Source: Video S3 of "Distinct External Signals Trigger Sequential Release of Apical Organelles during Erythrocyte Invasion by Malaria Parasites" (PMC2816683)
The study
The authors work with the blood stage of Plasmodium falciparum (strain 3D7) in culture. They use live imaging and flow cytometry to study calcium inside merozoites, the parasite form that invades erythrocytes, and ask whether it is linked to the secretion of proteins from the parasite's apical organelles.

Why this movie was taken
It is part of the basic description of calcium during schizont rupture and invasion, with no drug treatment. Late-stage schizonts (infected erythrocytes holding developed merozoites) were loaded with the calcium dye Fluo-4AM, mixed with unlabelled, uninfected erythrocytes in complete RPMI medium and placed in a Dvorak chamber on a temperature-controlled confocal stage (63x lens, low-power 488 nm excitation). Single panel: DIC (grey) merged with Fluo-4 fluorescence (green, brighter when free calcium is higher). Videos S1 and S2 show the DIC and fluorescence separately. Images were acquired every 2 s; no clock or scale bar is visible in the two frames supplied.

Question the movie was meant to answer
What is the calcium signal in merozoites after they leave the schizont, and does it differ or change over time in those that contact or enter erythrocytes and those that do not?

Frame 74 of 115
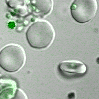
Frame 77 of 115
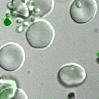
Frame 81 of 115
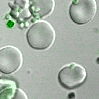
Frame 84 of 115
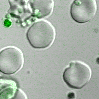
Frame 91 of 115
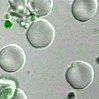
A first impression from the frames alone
Brief, patchy Fluo-4 brightening at a parasite–host contact before that host crenates. At frames 84–85 a pale, strongly Fluo-4-positive patch, broader than one merozoite, stands out at this contact. By frame 88 only separate, dimmer parasites remain there. The same erythrocyte visibly crenates about 30–40 s later. The notes reported no flash, but that conclusion came mainly from the isolated, well-tracked pair. In other work, erythrocytes loaded with calcium dye show a point-like signal at the parasite interface just before entry. Here the host is unloaded, so the signal would have to come from the merozoite or from dye passed into the host, which is my inference. Stacked, refractile parasites moving into focus could look the same.

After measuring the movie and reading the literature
Crowded malaria parasites, not a clear calcium flash
In the one recording available, a glowing patch where malaria parasites touch a red blood cell lasts too long to be a brief flash and is best explained by dye-filled parasites crowding together, although a small real calcium rise cannot be excluded.

The deciding tests come first. Telling a calcium rise from crowding needs a z-stack or a calcium-insensitive dye; neither exists here. Nor is there an independent recording, because the three movies are channels of one event. The substitute test, whether the total glow of the group stays constant, favours crowding but is not clean.

When a schizont bursts, its merozoites often land together on a nearby erythrocyte. Here only the parasites carry the calcium dye. The first reader saw a pale green patch at one crowded contact in frames 84-85 and suggested a brief calcium signal before that erythrocyte crenated.

The patch is there in the fluorescence-only channel, but it is not a flash. Local signal is near plateau from frame 83 to 89, and frame 88 (1517 counts) equals frame 85 (1522). The paleness is mostly DIC refractility. In DIC alone, separate bodies at frames 80-82 lie closer together at 83-86.

In the box holding the whole group, frames 84-86 give 2841, 2704 and 2439 counts against 2737 +/- 304, while one added merozoite's worth would reach about z = 3.6. Varying box and baseline weakened this. Against nearby frames, 3 of 25 comparisons at frames 84-85 and 7 of 25 over frames 83-91 exceed baseline at z of 2 or more, all in the two boxes that cut off the upper parasites. Against frames 66-75, 10 of 10 show a rise, most of which in the main box came by frame 78. Movement into the box or focal slice would give both patterns, but that is inference. A simple overlap model matches the median peaks, yet its ranges overlap.

One region inside the host drifts up slightly after frame 83. Another erythrocyte reaches the same level at the end, and this host read similarly at frames 40-56, so dye passing into the host is not shown.

The host does crenate, with its outline altered by frames 96-98. This is one host, with merozoites on it from about frame 40 and deformation from about frame 60; cause is untested.

The source paper follows other merozoites: Figures 1 and S2 show falling calcium in invaders, and Figures S1 and 6 concern isolated merozoites. None shows this contact. The nearest study, PMC4344246, found point-like signals in 112 of 248 invasions using dye-loaded erythrocytes, which an unloaded host cannot reproduce.

I put crowding and overlap at about 80%. A modest rise, below one merozoite's signal, stays open. Nothing new is established.

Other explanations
1. Modest calcium rise in one or more merozoites, about 10%: would explain the 200-540 count excess in the two cut-off boxes; against, no excess in the boxes that include the upper parasites, and no brief flash. 2. Parasites entering the confocal slice from above or below, about 5% as the whole account (also part of the best explanation): would explain the higher sum than at f66-75; no z-stack to test it. 3. Dye or calcium entering the host, about 3%: one host-interior region rises slightly, 0.03 +/- 0.44 (f76-82), 0.84 +/- 0.33 (f83-88), 1.25 (f89-95), 1.69 +/- 0.22 (f103-115), and two others do not rise clearly until late. An erythrocyte not at the contact also reaches 1.72 at f103-115, and the same host region already read 1.15 at f40-56, so this is not specific; a small leak is not excluded. 4. DIC display alone, about 2%: explains the pale look but not the denser S2 signal. Link to crenation: 1 of 1 host, untested for cause; merozoites lay on it from about f40 and its edge was deformed from about f60.

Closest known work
PMC4344246 (opened, passages) is nearest: Fluo-4-loaded erythrocytes show a point-like signal at the invasion site in 112 of 248 invasions, beginning on average 3.5 s before entry and lasting 11.3 s. Same: contact site and later echinocytosis. Different: dye in the host and a signal at single invading merozoites; here dye in the parasites, a crowd, and about 18 s or longer. PMC2816683 (source, opened): same recording; reports falling merozoite calcium on attachment. PMC4687929 (opened, passages): live invasion imaging includes echinocytosis; the passage returned has no calcium patch. PMC10113305 (not opened; abstract opening only): Yoda1 raises red-cell calcium with echinocytosis. Left as new: nothing established.

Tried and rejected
Peak brightness alone rejected, since overlap raises it. A larger whole-cluster box is too noisy (an added merozoite gave z = 1.6). Per-merozoite tracking failed: local maxima merge into one at f82-93. My first statement that host cytoplasm stays flat was too strong; a check shows a small late drift, not specific to this host. My first toy model was a single hand-read layout; with jitter its ranges overlap. The fixed box and baseline of a check were varied in a check, which weakened the claim of exact conservation.

